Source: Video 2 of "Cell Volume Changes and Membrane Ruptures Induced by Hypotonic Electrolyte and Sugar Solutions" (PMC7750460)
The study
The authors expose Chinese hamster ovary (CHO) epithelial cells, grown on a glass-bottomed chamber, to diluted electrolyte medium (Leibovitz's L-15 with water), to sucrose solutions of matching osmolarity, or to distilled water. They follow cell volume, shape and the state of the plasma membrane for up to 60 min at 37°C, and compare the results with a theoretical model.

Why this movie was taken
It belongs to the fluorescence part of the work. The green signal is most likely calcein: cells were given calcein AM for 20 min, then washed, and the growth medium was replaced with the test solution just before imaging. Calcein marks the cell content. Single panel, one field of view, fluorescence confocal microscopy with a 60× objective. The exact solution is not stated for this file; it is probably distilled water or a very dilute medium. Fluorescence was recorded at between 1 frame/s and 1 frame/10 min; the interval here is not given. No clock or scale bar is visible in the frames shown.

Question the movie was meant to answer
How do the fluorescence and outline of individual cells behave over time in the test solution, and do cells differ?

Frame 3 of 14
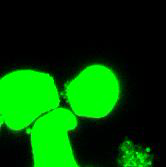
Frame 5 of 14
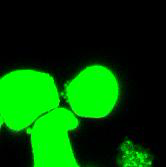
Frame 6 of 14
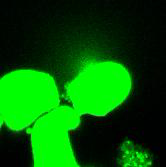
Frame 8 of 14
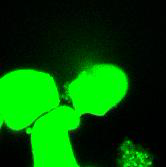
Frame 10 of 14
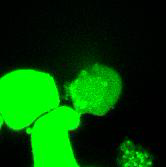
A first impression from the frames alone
At rupture the cell lurches outward about crosswise to the dye jet and its profile grows just as its barrier fails. Between frames 5 and 6 the dome extends by about a fifth of the cell's width, while calcein leaves from a different side. The fringe side stays put and the margin near the elongated cell turns concave. A simple burst should deflate the cell, and jet recoil should push it opposite the plume; neither fits well. The cortex or adhesions may fail at the same time as the membrane, so that pressurised cytoplasm surges into a weak dome, or the cell may peel from the glass and tilt. If the cortex fails first, the surge could be the cause of the membrane tear and not its result. The frames do not give the order.

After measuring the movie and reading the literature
Bursting swollen cells can bulge on one side
When a swollen cell tears in very dilute medium its outline can bulge out on one side instead of simply shrinking; this was seen in three of the four ruptures shown by this paper, but the cause is untested.

No z-stack or marker for membrane, actin or adhesion exists for these events, so the cause of what follows is untested. The outward movement itself is clear.

In very dilute medium cells swell into taut, nearly round 'cell-vesicles' that may tear. In Video 2, as dye first appears outside, the upper-right edge moves out 14-15 px, over a quarter of the cell's width, while the lower edge moves in 3.5 px and the left side stays. The section grows 36-40% at three thresholds; neighbours do not move, and the edge is not blurred. Dye spreads at 111 degrees, the bulge points to 30-39 degrees, and the edge is nearly back by frame 10. Recoil would point elsewhere.

One-sided bulging appears in 3 of the 4 ruptures this paper shows. Video 1 repeats it about crosswise to a particle stream, but once an earlier upward drift of the whole cell is allowed for the net bulge is only 11-15% of the radius. Fig. 3 top shows it with the pore marked at the bulge; Fig. 3 bottom does not show it. Crosswise thus holds in 2 of 3 bulging cells and is no rule.

A burst need not shrink every outline. A sphere has the most volume for its membrane, so losing volume forces another shape, and one section may widen as the cell sinks. I favour this slump with one-sided spreading (45%), with tilting or peeling alone close behind (30%). Video 1 speaks against pure tilt there: a membrane spot moves 22 px while the nucleus region moves about 4.

Several measurements go against me. In Video 2 the width across the bulge does not fall (49.6 to 50.8 px), so unseen height loss must be assumed. Its bulge is largest at first leak and then recedes, which would also suit a brief surge. The dome is not clearly poorer in granules once brightness is allowed for.

The reader's wider idea, internal failure before the tear, gains nothing on order: Video 2 has both events in one interval, and in Video 1 motion on the leak side is already up when the bulge begins. The same group reported no apical actin in nystatin-swollen cell-vesicles, which leaves little cortex there to fail.

The paper's text mentions leakage, shrinkage and smaller radius, not the bulge, though Fig. 3 shows it. Nearest known is ballooning at membrane failure in lytic cell death (PMC6294780). What is left is a small observation of bulge direction relative to a visible leak, in 2 cells.

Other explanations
(a) Tilt, peel or roll alone, bringing a wider part of the dome into the section: about 30%. For: one section only, soft dome edge, width across unchanged (16, 36). Against: in Video 1 membrane moves relative to the nucleus (24, 25); not testable in Video 2.
(b) Membrane-cortex bonds or adhesions fail with or before the membrane and cytoplasm surges into a weak side (reader's idea): about 18%. For: fast, one-sided, largest at the first leaking frame, then receding; width across not reduced (16, 36). Against: sister paper found no apical actin in cell-vesicles after nystatin (20, 32). Order: Video 2 has both events in one interval; in Video 1 motion right of the cell is already up at 6->7 (right-mid 1.01->1.65, lower-right 1.64->2.52; controls flat, 36), though debris and the moving rim may add to it. My earlier hint that the bulge precedes the leak is withdrawn.
(c) Jet recoil: under 3%; it would push towards about 291 deg, the extension is at 30-39 deg (33).
(d) Glare, saturation or threshold artefact for the dome shift: under 2% (16, 33). Remainder: other or mixed.

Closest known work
PMC6294780 (opened, passages, 30), nearest: in pyroptotic and necroptotic macrophages balloon-like protrusions appear together with loss of membrane integrity and are not blocked by myosin II or ROCK inhibitors. Same: protrusion as the barrier fails. Differs: regulated lytic death, 3 min frames, no direction relative to a leak in the passages read.
PMC5082891 (opened, passages, 20, 32; its videos not seen): same group and cells, nystatin. Same: slow ruptures with leakage and smaller radius afterwards, no apical actin. Differs: no outward bulge found in those passages.
Not opened, search abstracts only: PMC6391022 (bleb inflation by redistribution of cytoplasm), PMC5709380 and PMC9037949 (cortex weakening and blebs); PMC12550850 (adhered vesicles flatten on deflation), a check.
Left as new: direction of the bulge relative to a visible leak in osmotic rupture, in 2 cells, with a third against a fixed crosswise rule.

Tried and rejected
Stage drift (6), blur, threshold and glare (16, 33): do not explain the dome shift. Recoil: wrong direction (33). A fixed crosswise rule: 2 of 3 bulging cells only (27). Bulge before leak in Video 1: leak-side motion is already up at 6->7 (36), withdrawn. Organelle-poor dome in Video 2: raw granularity 8 against 23 (24) was mostly brightness, withdrawn (36). Lengthening within the plane alone: no narrowing across (36). 'Over 20%' in Video 1: cut to 11-15% of the radius after allowing for the earlier drift of the cell (36). Whole-outline area in Video 1 rose only 7% and its trace jumps at some angles (13, 24), so it is not used as evidence. Searches for direct reports of bulging at osmotic rupture (17-19, 21-23, 28, 29, 34) found none, which is weak evidence of absence.

